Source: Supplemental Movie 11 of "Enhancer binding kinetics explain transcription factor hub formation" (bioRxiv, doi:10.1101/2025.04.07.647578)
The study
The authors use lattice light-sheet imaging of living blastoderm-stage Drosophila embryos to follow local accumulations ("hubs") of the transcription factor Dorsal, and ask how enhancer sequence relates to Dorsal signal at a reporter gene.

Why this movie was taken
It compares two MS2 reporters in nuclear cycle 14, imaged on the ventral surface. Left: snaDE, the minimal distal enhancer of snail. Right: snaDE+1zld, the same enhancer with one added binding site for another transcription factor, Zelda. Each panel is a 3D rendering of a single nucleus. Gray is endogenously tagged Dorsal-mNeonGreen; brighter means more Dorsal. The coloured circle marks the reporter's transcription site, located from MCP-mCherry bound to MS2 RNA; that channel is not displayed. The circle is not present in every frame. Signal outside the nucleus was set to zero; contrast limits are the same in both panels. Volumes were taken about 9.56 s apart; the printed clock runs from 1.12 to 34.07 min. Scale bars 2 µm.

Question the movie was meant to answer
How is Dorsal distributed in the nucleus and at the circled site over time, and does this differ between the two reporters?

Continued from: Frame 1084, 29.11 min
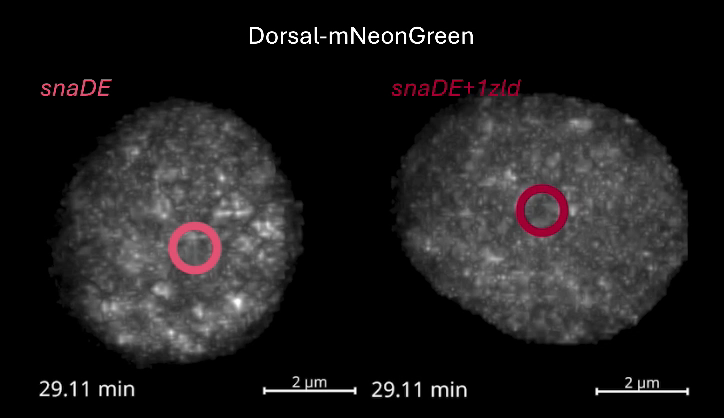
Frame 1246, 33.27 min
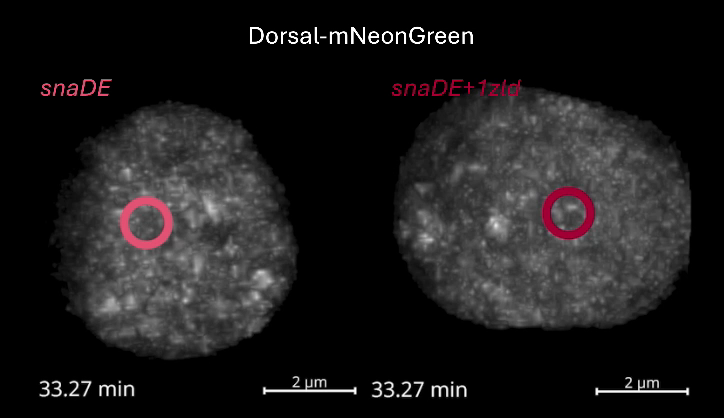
Both genes keep transcribing detectably, and Dorsal visits snaDE again while hubs elsewhere dissolve and re-form over tens of seconds to a minute or two. At snaDE a small bright patch enters the circle at 30.55 min and becomes a dense accumulation at 30.71 min, about 1.5 times the nuclear average, then is gone by 30.87 min. The gene moves under 0.2 µm as Dorsal gathers, so local binding or a drifting cluster is likelier than the gene's own motion. It shifts about 0.3 µm as the Dorsal is lost. In that nucleus a strong hub also lines one edge at 29.75 min and fades by 30.55, and later hubs form at other peripheral sites.

In the snaDE+1zld nucleus, Dorsal is almost even at 30.39 min. It then gathers into one hub near the edge and another in the interior at 31.19. The interior one weakens and is lost by 31.99, and two hubs stand in similar regions at 33.27 min. Dorsal probably reoccupies the same site-rich chromatin, but the interior hub returns more than half a micrometre away, so nuclear motion or different chromatin remains possible. Its reporter, over a micrometre from that hub, gets only small spots at 29.75 min and modest patches at 31.35, 32.79 and 33.27 min, perhaps weak visits. The extra Zelda site's clearest correlates remain early onset and frequent early Dorsal visits, in one nucleus each and with more Dorsal in that nucleus from the start.

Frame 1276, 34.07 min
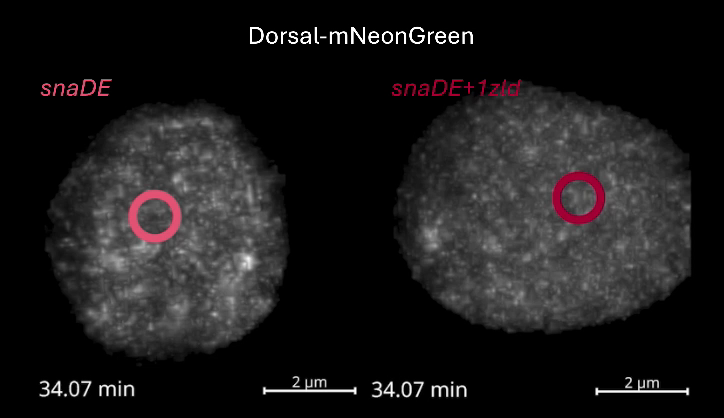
Dorsal makes one more brief, partial visit to the active snaDE gene. Dorsal inside the circle is modest at 33.59 min, forms a small dense spot at the inner rim at 33.75 while the rest of the circle stays near average, is a moderate patch at 33.91 and is low by 34.07. The gene moves about 0.4 µm as the spot appears and another 0.2 and 0.35 µm in the next two volumes, so gene and Dorsal-rich chromatin probably met and parted by motion, although Dorsal turnover could contribute. This is weaker than the visits at 23.19 and 30.71 min but again shows that the extra Zelda site is not required. The nucleus's strongest hub, near one edge, is lost at 33.59 min and back nearby at 33.91.

In the snaDE+1zld nucleus, both hubs largely vanish within 10 s, though rotation could contribute. Dorsal returns modestly near the edge from 33.59 min, probably rebinding there. The reporter's modest patch is gone by 33.43 min; both reporters remain active to the end.

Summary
In ventral blastoderm nuclei, Toll signalling lets Dorsal enter and activate mesoderm genes such as *snail*; Zelda is known to help Dorsal reach many targets [PMC4617966]. In both nuclei average Dorsal rises by about 40% in the first two minutes, and it forms hubs that appear, move and disperse over tens of seconds, probably through exchange and rebinding on moving chromatin. The snaDE+1zld nucleus holds more Dorsal from the start, before either reporter is detected. Its reporter is first circled at 3.20 min, in dense Dorsal almost where a hub had just been. Dorsal leaves by 3.52 min, then returns densely at 4.64, 5.28, 7.04–7.52, 8.32–8.64 and 9.44 min and once more at 12.32 min, while RNA stays detectable between visits. The snaDE reporter is first circled at 8.80 min, also in dense Dorsal that is gone 10 s later. It later gets clear brief visits at 23.19 and 30.71 min. Otherwise Dorsal is mostly low to moderate at both active genes, while strong hubs continue elsewhere. By 34.07 min the snaDE+1zld nucleus has lost its early Dorsal excess.

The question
The movie answers partly. It clearly shows that Dorsal is clustered and changeable, and that hubs meet the gene intermittently rather than staying on it. Both reporters are first detected with dense Dorsal at the site, yet active genes can have little Dorsal (3.52, 20.79 and 34.07 min). The reporters differ in onset (3.20 versus 8.80 min) and in how often dense Dorsal is seen: repeatedly at snaDE+1zld before about 9.5 min, but only in isolated volumes at snaDE. Later both genes get only scattered visits. The movie cannot show that the Zelda site caused this. There is one nucleus each, their Dorsal levels differed from the start, snaDE could not be located before 8.80 min, and overlap in depth can mimic contact. Onset also varies widely: another snaDE nucleus in this study (Movie 10) is first circled at 2.40 min, and in the Zelda movie (Movie 12) snaDE+1zld and snaDE are first circled at 12.64 and 16.96 min. In published populations, one added Zelda site did speed activation of a shortened form of this enhancer [PMC6281682].

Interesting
1. Gene and hub may meet and part by motion. The snaDE+1zld gene shifted about half a micrometre toward a cluster at 4.64 and 8.32 min and moved away from a still-bright hub by 9.92 min. A hub might therefore serve several genes. Moderate confidence; nuclear rotation is an alternative. Test by tracking gene, hub and a reference locus in 3D, with RNA output.

2. Dorsal occupies one region near the snaDE+1zld nucleus's edge almost continuously from about 10 to 20 min, then on and off until late, drifting slowly along the edge and away from the reporter. It may mark a cluster of Dorsal targets. Fairly sure of recurrence, unsure of identity. Test by labelling candidate loci, including endogenous *snail*, and with DNA-binding-deficient Dorsal.

3. Dorsal in the snaDE+1zld nucleus becomes dimmer and more even after about 3 min. Its outline expands most in the first several minutes, but the dimming continues long after and the summed signal also falls, so dilution alone is unlikely. Export, degradation or bleaching could contribute; low confidence in cause. Test by measuring total Dorsal and volume with bleaching controls.

